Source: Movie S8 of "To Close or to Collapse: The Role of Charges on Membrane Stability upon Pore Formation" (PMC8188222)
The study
The authors make giant unilamellar vesicles (cell-free, cell-sized lipid bilayer shells) from neutral lipid (PC) alone or mixed with negatively charged lipid (PG). They porate the membranes with electric pulses or a detergent and compare how vesicles of different composition respond.

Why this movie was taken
It belongs to the detergent experiments, done without any electric field. One negatively charged vesicle, POPC:POPG (1:1), is incubated with Triton X-100 (1 mM final concentration). The membrane carries 0.5 mol% of the fluorescent lipid DPPE-NBD (green). The small water-soluble dye sulforhodamine B (SRB, red, 2.5 µM) is in the outside medium, so red signal shows where this dye is. Single-view confocal cross-section with both colours overlaid. The printed clock runs from 0 to about 4 min 31 s, counted from the start of observation, not necessarily from detergent addition; 211 frames, about 1.3 s apart, and playback is sped up. Scale bar 10 µm.

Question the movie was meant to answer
How do the membrane of a charged vesicle and its barrier to a small dye behave over time in the presence of detergent?

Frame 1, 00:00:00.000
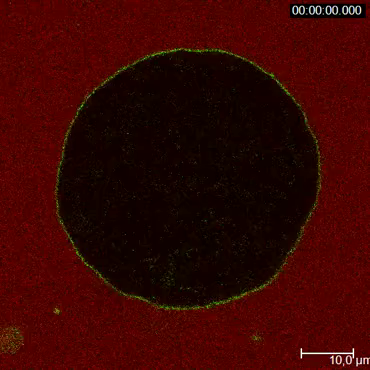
The system is a single giant vesicle, a closed bilayer of POPC and negatively charged POPG about 50 µm across, with no proteins, cytoskeleton or repair machinery. Its barrier comes from the lipids alone: the hydrocarbon core keeps out a charged, water-soluble dye like SRB unless aqueous defects open, and line tension along a pore's edge normally tends to close it. Triton X-100 challenges this. From other work, its monomers partition into the bilayer and expand its area, cross to the inner leaflet fairly quickly, and can stabilise pore edges before lipid is carried off into mixed micelles. The experiment asks how long the charged membrane stays sealed, and whether it leaks gradually or fails abruptly.

At this moment the barrier is intact: SRB fills the medium while the lumen is almost free of it, and DPPE-NBD traces a thin, continuous rim with no resolvable gap. The rim is not a taut circle but gently undulating, with flattened and slightly indented stretches, so the membrane has spare area and low tension. Detergent already inserted could have supplied that area, since the clock need not start at addition, but the vesicle may also have been floppy beforehand. The small NBD-labelled bodies nearby are probably other vesicles or lipid aggregates.

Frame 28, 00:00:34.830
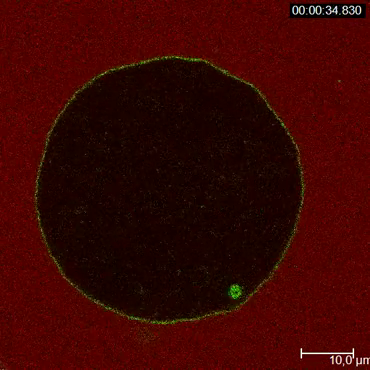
The membrane stays closed at optical scale and soft, but its barrier to SRB is already slightly imperfect. Luminal SRB climbs steadily from about 21% to 30% of the medium while the medium stays constant, so dye is entering through small or short-lived defects. A detergent effect is likely, although no vesicle without detergent is shown. The starting 21% may include background. The leak is slow: by a rough diffusion estimate, a single lasting pore would need to be only about half a micrometre wide to supply it, so a lasting pore of several micrometres is unlikely.

DPPE-NBD stays continuous around the vesicle, while bends and flattened stretches come and go at different places along the rim. This is how a low-tension bilayer with spare area moves under thermal forces. The cross-section is about 2% wider, which would fit Triton X-100 adding area, but a slow shift in focal plane could do the same.

An NBD-labelled body about 2–3 µm across comes into view in the lumen near the membrane at about 0:32. It shows little SRB, so it is probably an internal vesicle or lipid aggregate that drifted into focus; a fresh inward bud would probably have trapped dyed medium. No budding was seen.

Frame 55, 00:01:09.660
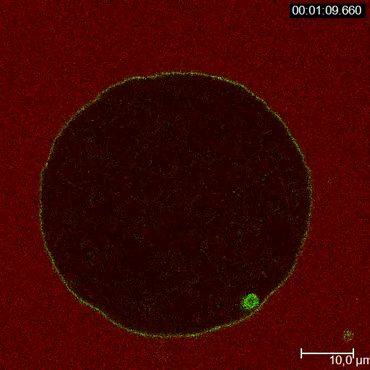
The charged membrane still holds more than half of its barrier, but the leak quickens. Luminal SRB climbs from about 30% to 44% of the medium, evenly and without a plume at any point on the rim. The rise per second is about a third faster than before, although the concentration difference that drives it has shrunk, so the membrane itself has become more permeable. Small or short-lived defects, probably detergent-stabilised, would admit dye that then spreads across the lumen within seconds. The medium stays constant, so a change in illumination does not explain the rise.

DPPE-NBD remains continuous, and shallow dents keep moving around the rim, so the bilayer is still slack. The cross-section widens by roughly another 1%, to about 51 µm. Continued area gain from inserted Triton X-100 could do this, but so could slow focal drift; there is no sign of lipid loss to micelles.

The internal body resolves at times as an NBD-labelled ring with a dark centre, making a small vesicle more likely than a solid aggregate. It fades and returns near the membrane, as expected if it moves through the focal plane; it may be tethered there, but no neck is visible.

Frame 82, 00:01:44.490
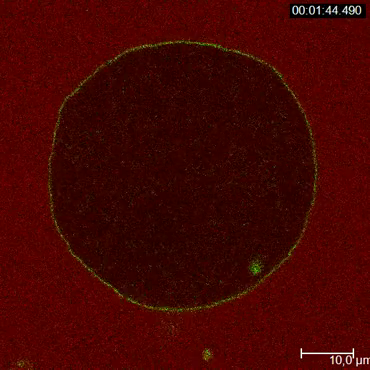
The vesicle keeps admitting SRB, and faster, while its membrane stays continuous. Luminal SRB reaches about 60% of the medium, roughly half of the way from its starting level, and the medium has not brightened to match. No stretch of rim shows a plume. Measured against the shrinking difference across the membrane, permeability is now more than twice that of the first half minute. By rough diffusion estimates this would take one pore about 1.5 µm wide, or about twenty pores 0.1 µm wide, or a few hundred near 10 nm. No micrometre-wide gap appears in the rim, so many small defects, probably stabilised by Triton X-100, fit better, though a gap outside this plane cannot be excluded.

The cross-section stays near 51 µm and shallow corners and flat stretches keep shifting around the DPPE-NBD rim, so the bilayer is still slack; its slow widening has almost levelled off. Near 1:38 the rim looks cut off along a straight scan line, almost certainly because the view was shifted mid-scan: no dye rushed in and the rim is whole in the next frame, 1.3 s later.

The internal body blurs and dims but follows the vesicle as it shifts, as expected for an enclosed vesicle leaving focus; dissolution by detergent cannot be excluded.

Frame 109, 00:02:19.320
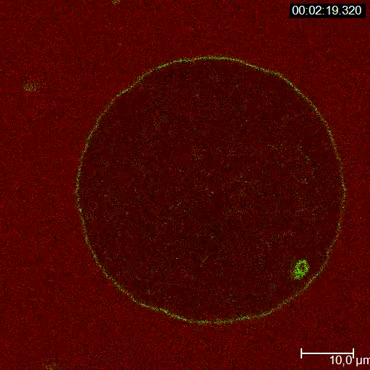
The charged vesicle leaks SRB through a membrane that stays in one piece and becomes steadily more permeable. Luminal SRB reaches about 75% of the medium, gradually and evenly, with no plume or sudden jump. The lumen gains dye as fast as in the previous interval although the concentration difference driving it has fallen by more than a third, so detergent-stabilised defects have probably become more numerous, larger or open for longer. By rough diffusion estimates, one lasting pore would need to be about 2 µm wide to sustain this pace. A pore 1 µm wide would need about three minutes for most of the filling, and a single pore of 0.1 µm about half an hour. A 2 µm gap in this plane would show, and none does, so some tens of pores near 0.1 µm, or hundreds of smaller ones, are the likelier route; a gap out of plane remains possible.

The DPPE-NBD rim remains continuous and its dents keep shifting, so the bilayer is still slack. The cross-section turns from widening to slight narrowing, from about 51.3 to 50.5 µm, which could be early lipid loss or focal drift. The steps in the rim at 2:01 and 2:04 are again mid-scan shifts.

The internal body dims near 2:08, then returns as a bright NBD ring, which weakens the earlier idea that it was dissolving and supports an enclosed vesicle crossing the focal plane.

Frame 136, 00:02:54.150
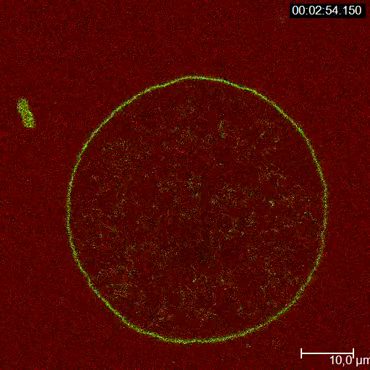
The charged vesicle has lost most of its barrier to SRB, yet its bilayer remains closed at optical scale. Luminal SRB reaches about 90% of the medium without a plume or rupture. With fixed pores, the net inflow should slow as the difference shrinks; instead the lumen keeps gaining dye at almost the same rate, so permeability has roughly doubled again. Sub-resolution pores that grow or multiply, probably with Triton X-100 stabilising their edges, fit this best.

DPPE-NBD roughly doubles around the whole rim at 2:41, starting part-way through one scan along a straight line. A body outside brightens too, so this is a detector or laser change, not a gain of lipid, and it may add a trace of signal to the SRB reading. The brighter rim shows no visible gap. At this sensitivity the lumen shows a faint, thread-like NBD texture that the medium lacks, probably fine tubules or other membrane inside the vesicle. In other work, electroformed vesicles of PC and charged PG carry inward lipid nanotubes (PMC6081385).

The cross-section is about 1.5% smaller, near 49.7 µm. Lipid loss could explain this, but so could focal drift; shallow bends persist, somewhat weaker than at the start, so some slack remains. The internal vesicle fades by 2:47, with its fate unresolved.

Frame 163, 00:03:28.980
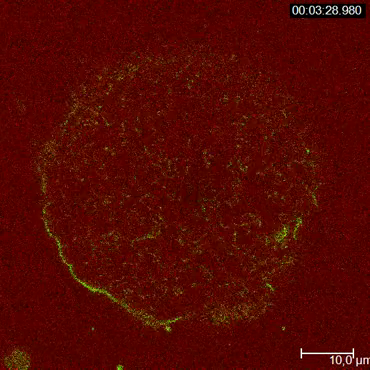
The charged vesicle abruptly loses its closed bilayer, ending the long phase of leakage through a continuous membrane. DPPE-NBD still traces a whole rim at 3:26, with newly deepened bends. At 3:27.7 about a third of it is gone, mostly along one flank, and the neighbouring membrane folds inward and bulges outward. At 3:29 only about a third remains, mainly one crinkled stretch roughly opposite the first gap, with short strands and diffuse lipid signal elsewhere. Loss that spreads from one flank to the other within about 3 s fits a macropore opening there and expanding, although its edge is not resolved. The study's wide-field movies of such vesicles in detergent show an opening widen from one side over seconds with the same crinkling.

SRB had equalised by about 3:20, so dye entry preceded the collapse. Probably Triton X-100 built up until pore edges cost too little energy to limit opening. In other work, 50% charged lipid roughly halves edge tension (PMC9710609), so POPG may favour this, but this movie has no neutral comparison. The cross-section narrowed by 2–3% to about 48.5 µm before failure, some 5% below its widest, consistent with gradual lipid loss or focal drift. A bright internal body reappears near the membrane at 3:21, probably the earlier vesicle, then looks irregular amid the remnants.

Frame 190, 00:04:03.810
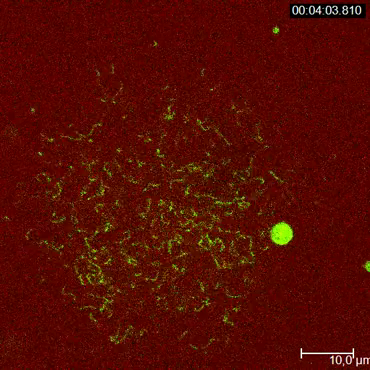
The vesicle does not reseal after failing: its membrane now persists as scattered, lipid-rich strands, with no lumen left to hold a separate SRB level. The last rim segments shorten by 3:34 and are gone by 3:40. Over the same seconds DPPE-NBD inside the old footprint rises by about 40%, as expected if the broken bilayer joins the fine lipid texture already seen in the lumen. From 3:42 bright threads and loops a few micrometres long fill the footprint, rearranging between frames. All NBD signal more than doubles from one frame to the next, as it did at 2:41, so this is most likely another detector or laser change and the threads need not have formed then.

The remnants still span roughly 50–55 µm instead of retracting into a compact mass. That suggests little edge tension remains, probably because Triton X-100 stabilises the exposed edges. The threads are probably tubules, as the authors describe for fragments of other charged vesicles that burst, though ribbons or sections through a perforated sheet are possible; true mixed micelles are usually too small to resolve. The area they cover falls by about a third by 4:03, compatible with ongoing solubilisation, bleaching or drift out of plane.

A filled NBD-rich sphere, about 4 µm wide, is sharp by 3:52. It emerges where the internal vesicle was, through blurred views there at 3:38–3:50, so it is probably that vesicle, now no longer enclosed and possibly multilamellar.

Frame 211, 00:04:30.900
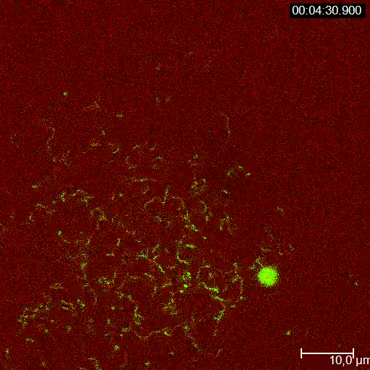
The collapsed vesicle ends the movie as a loose, thinning collection of lipid-rich threads, with no sign of resealing. Over the last 27 s, DPPE-NBD still marks bent and sometimes branched threads that rearrange between frames, but they become sparser and the gaps between them widen. Continued solubilisation by Triton X-100 probably contributes, though spreading, focal changes and drift partly out of view could also thin them. No closed rim reforms and SRB is even throughout, so no dye barrier remains.

The remnants and the NBD-rich sphere move roughly together by about 8 µm, as expected for bulk flow or stage drift. Their staying grouped need not mean they are connected: micrometre-sized fragments would probably diffuse only a few micrometres in this time.

The sphere dims at 4:25 and recovers by 4:30, which favours focal movement over dissolution. If it is multilamellar, its outer layers may slow detergent attack on the inner ones.

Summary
This cell-free vesicle separates SRB by its POPC:POPG bilayer alone, without proteins or repair machinery. Triton X-100 inserts between lipids and, from other work, adds area, crosses the bilayer within a second and eventually carries lipid into micelles (PMC6733941).

At 0:00 most of the barrier is intact: the lumen has about a fifth of the medium's SRB signal, some of it possibly background, inside a continuous DPPE-NBD rim about 50 µm across. The rim stays slack, its shallow dents shifting throughout the closed phase. Luminal SRB rises from the first half minute, to about 30% of the medium at 0:35, 44% at 1:10, 60% at 1:44, 75% at 2:19 and 90% at 2:54, and equalises by about 3:20, with no visible gap or plume. The rise does not slow as the difference shrinks until the last half minute, so permeability keeps growing, several-fold in all. The cross-section widens by about 3% up to about 1:40, then narrows by about 5%; detergent insertion followed by lipid loss would do this, but so would steady focal drift.

The rim is whole at 3:26, broken along one flank at 3:28 and down to about a third at 3:29; its last pieces are gone by 3:40. Lipid-rich threads fill roughly the old footprint and become sparser by 4:31. The vesicle does not reseal. The NBD jumps at 2:41 and 3:42 are instrument changes.

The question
In detergent, the charged vesicle loses its dye barrier gradually, then its closed bilayer abruptly. Frames at 0:00, 1:10, 2:19 and 2:54 show SRB filling the lumen while the rim remains continuous; frames from 3:26 to 3:29 show the collapse, and those to 4:31 show fragments without resealing.

The movie answers the descriptive question clearly for this one vesicle. It answers the mechanism only partly: pores are never resolved, detergent addition is not timed, and one plane may hide openings elsewhere. Without a neutral vesicle or a detergent-free control, it cannot show that charge or Triton X-100 caused this course.

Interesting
1. The membrane leaks for about three minutes before it breaks, and its permeability climbs all the way. By mid-leak a single pore would have to be about 2 µm wide, which the rim does not show, so many submicron pores are likelier. The order of events and the acceleration are clear; that detergent must lower edge tension past a threshold before one pore runs away is a guess. Adding dyes of several sizes at intervals, across detergent doses, would show whether pores grow or multiply.

2. The remnants form bent, sometimes branched threads across the old footprint instead of retracting, which suggests very low edge tension. A fainter thread-like NBD texture is already visible in the lumen before collapse, so some threads may be older internal tubules. I am confident of the threads, less of their structure or origin. Fast volumetric imaging and cryo-electron microscopy could settle this, and varying PG would test the role of charge.

3. An NBD-rich sphere outlasts the outer membrane and emerges where the internal vesicle was, so it is probably that vesicle. Outer layers may protect inner ones if it is multilamellar, or enclosure may have delayed its exposure to detergent. My confidence is moderate in the identity and low in the cause. Tracking unilamellar and multilamellar vesicles in three dimensions during the same exposure would test this.

